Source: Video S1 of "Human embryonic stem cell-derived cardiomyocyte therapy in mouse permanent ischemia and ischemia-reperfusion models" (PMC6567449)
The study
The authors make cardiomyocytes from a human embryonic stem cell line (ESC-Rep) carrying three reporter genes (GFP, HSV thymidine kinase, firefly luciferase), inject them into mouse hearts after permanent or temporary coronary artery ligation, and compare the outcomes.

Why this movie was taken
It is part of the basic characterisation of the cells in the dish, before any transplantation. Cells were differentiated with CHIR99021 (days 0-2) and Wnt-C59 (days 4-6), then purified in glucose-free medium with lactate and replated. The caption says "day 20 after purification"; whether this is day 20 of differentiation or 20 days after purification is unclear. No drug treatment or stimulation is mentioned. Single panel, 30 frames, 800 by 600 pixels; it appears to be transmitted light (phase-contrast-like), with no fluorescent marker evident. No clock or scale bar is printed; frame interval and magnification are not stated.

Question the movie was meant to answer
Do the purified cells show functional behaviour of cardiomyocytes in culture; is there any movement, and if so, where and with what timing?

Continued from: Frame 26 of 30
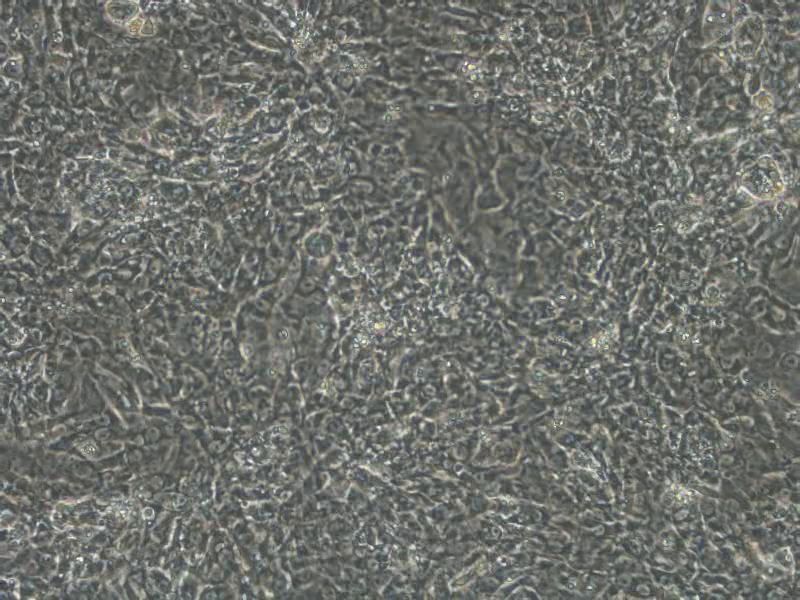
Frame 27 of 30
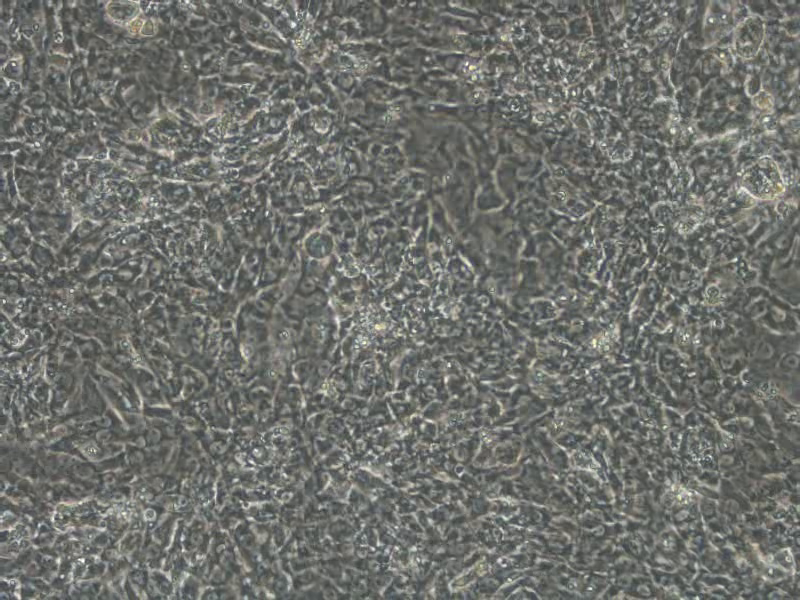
The leading side of the sheet keeps relaxing while the packed tissue elsewhere stays near its greatest shortening. The granule-bearing flat cell and the spindle-shaped cell above it move back into the sheet almost to their resting places, and the small round cell has just passed its own. The large granular cell and the cells near the opposite margin have moved only slightly back. Packed groups remain about 4 to 5% smaller in area, and the middle thin patch is stretched by about 2%.

The inward sideways movement of the flat cells is therefore their recoil, not a further pull outward. Falling calcium and detaching cross-bridges on the leading side would release them, and neighbours still shortened probably help draw them in. The far side should follow once its own myocytes clear calcium. The order again matches the earlier beats, so relaxation too is staggered across the sheet.

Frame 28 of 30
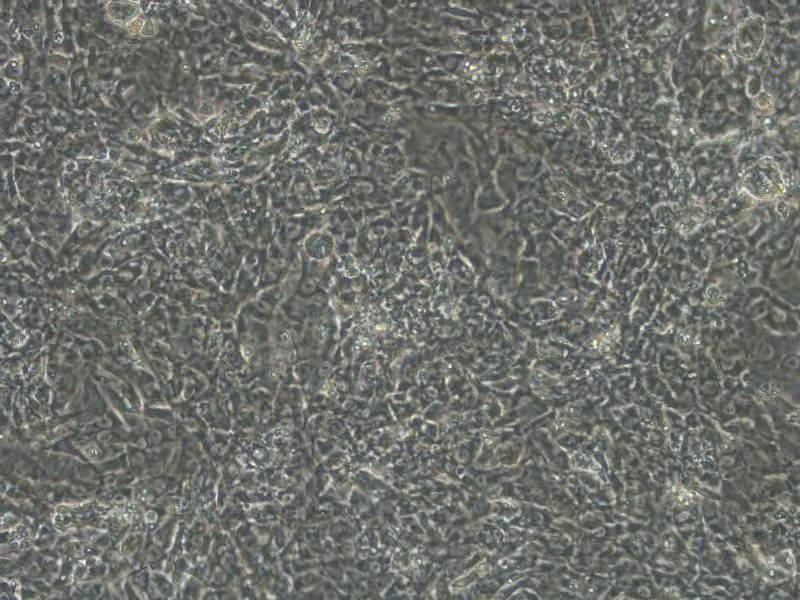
The sheet relaxes more widely. The granule-bearing flat cell and the spindle-shaped cell above it pass their resting places and the small round cell goes further past its own, as at frames 8 and 18. Packed granules near the opposite margin move clearly back toward it, and the large granular cell follows a little. The strongest packed group begins to regain area, while the lower middle remains about 4% smaller than at rest.

Calcium removal by SERCA and the sodium-calcium exchanger is probably letting cross-bridges detach on the leading side first. The lower middle is again the last to recover, so its still-shortened myocytes are the likely source of the drag that carries the released cells past rest. The same overshoot after each contraction argues against slow drift, which would build up from beat to beat. Later activation or slower calcium clearance could explain the lag of this region.

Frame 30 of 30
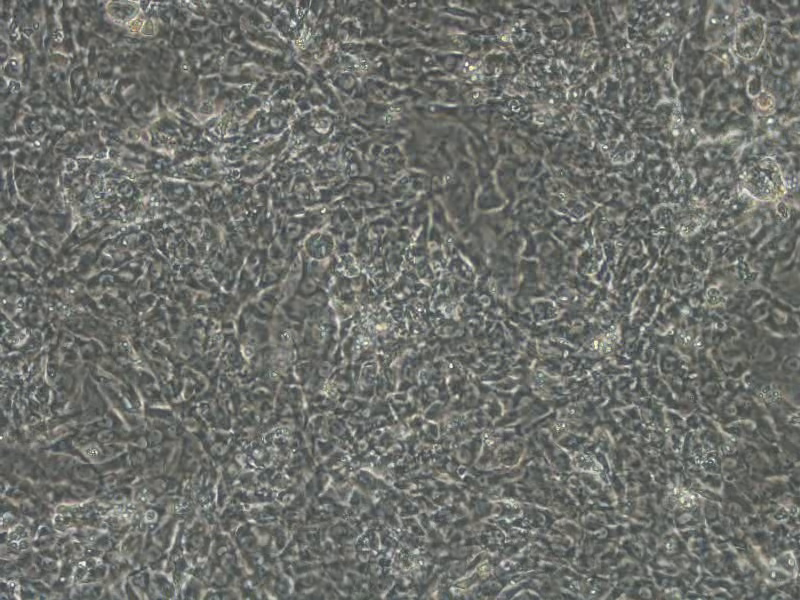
The third beat is nearly over when the movie ends. From frame 28 to frame 30 the large granular cell and the packed cells near the opposite margin complete most of their return, while the small round cell lingers beyond its resting place and starts to slip back. Packed groups have re-expanded to within about 1 to 2% of their resting area. This is the late relaxation seen at frames 9 and 10, so the sheet stops short of full rest. Calcium is probably low in most cells, with a few cross-bridges still active in the last groups to recover.

Overall, the unstimulated sheet contracts three times, with onsets near frames 3, 13 and 24, and relaxes after each. The pattern and its order across the sheet repeat closely, as in coupled, spontaneously active cardiomyocytes. Without a frame interval the rate is unknown, and calcium or voltage imaging would be needed to find the pacemaker and path of excitation.

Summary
The human stem cell-derived cardiomyocytes form a nearly continuous sheet of packed cells around thinner patches of flat and elongated cells. The unstimulated sheet beats three times in the 30 frames. In other work, such immature myocytes are spontaneously active because they lack inward-rectifier potassium current (PMC10751953), and their calcium transients need both L-type entry and sarcoplasmic reticulum release (PMC3069979). Only tissue movement is visible here.

Contractions begin near frames 3, 13 and 24. In each, packed groups lose about 3 to 5% of their area, with overall shortening greatest at about frames 6, 16 and 26 to 27, while the thin patch in the middle is stretched by about 2%. Cells along one side margin, with its thin patch, move first; the opposite and lower parts of the sheet follow about one to two frames later. Relaxation follows in the same order, and the leading cells overshoot their resting places before settling. The layout at frames 12 and 22 matches the start; the third relaxation is almost complete at the end.

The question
Yes, as far as movement can show it: the purified cells contract rhythmically without a stated stimulus. Successive beats are about 10.4 and 10.5 frames apart, so timing is regular over this short record, but three beats cannot test long-term stability and an unknown frame interval gives no rate. Each cycle is mostly movement, with only two or three frames of rest. Movement involves most of the field, least in the middle thin patch. Regions move out of phase and packed groups shrink while others stretch, which drift of the dish cannot explain, and the reversible cycles exclude migration. The sheet is therefore well coordinated but not perfectly simultaneous. The pacemaker site and the identity of every contracting cell remain unresolved.

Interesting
First, one side margin leads in all three beats, and the far side lags by about a tenth to a fifth of a cycle. Excitation may enter from that side, or some groups may develop force later. In other stem cell-derived sheets, contraction began at several sites while excitation travelled one way (PMC7511828), so confidence is high for the order of movement and low for its electrical cause. Voltage imaging with movement tracking would separate these.

Second, thin areas do not all behave alike. The middle patch and the spindle-shaped cells are stretched during contraction, probably as passive tissue, whereas the area around the granule-bearing flat cell shrinks early and recovers early. The flat cells may be non-myocytes that survived selection or well-spread myocytes. Confidence is good for the strain and low for identity. Staining the filmed field for cardiac troponin T, vimentin and connexin 43 would show which cells contract and couple.

Third, the field softens from frame 14 to 19, during the second beat, while rounded bodies and dark processes come into focus. The first and third beats bring no such change, so a focus shift is much likelier than thickening; it suggests an uneven or layered culture. Volumetric imaging at fixed focus would test this.

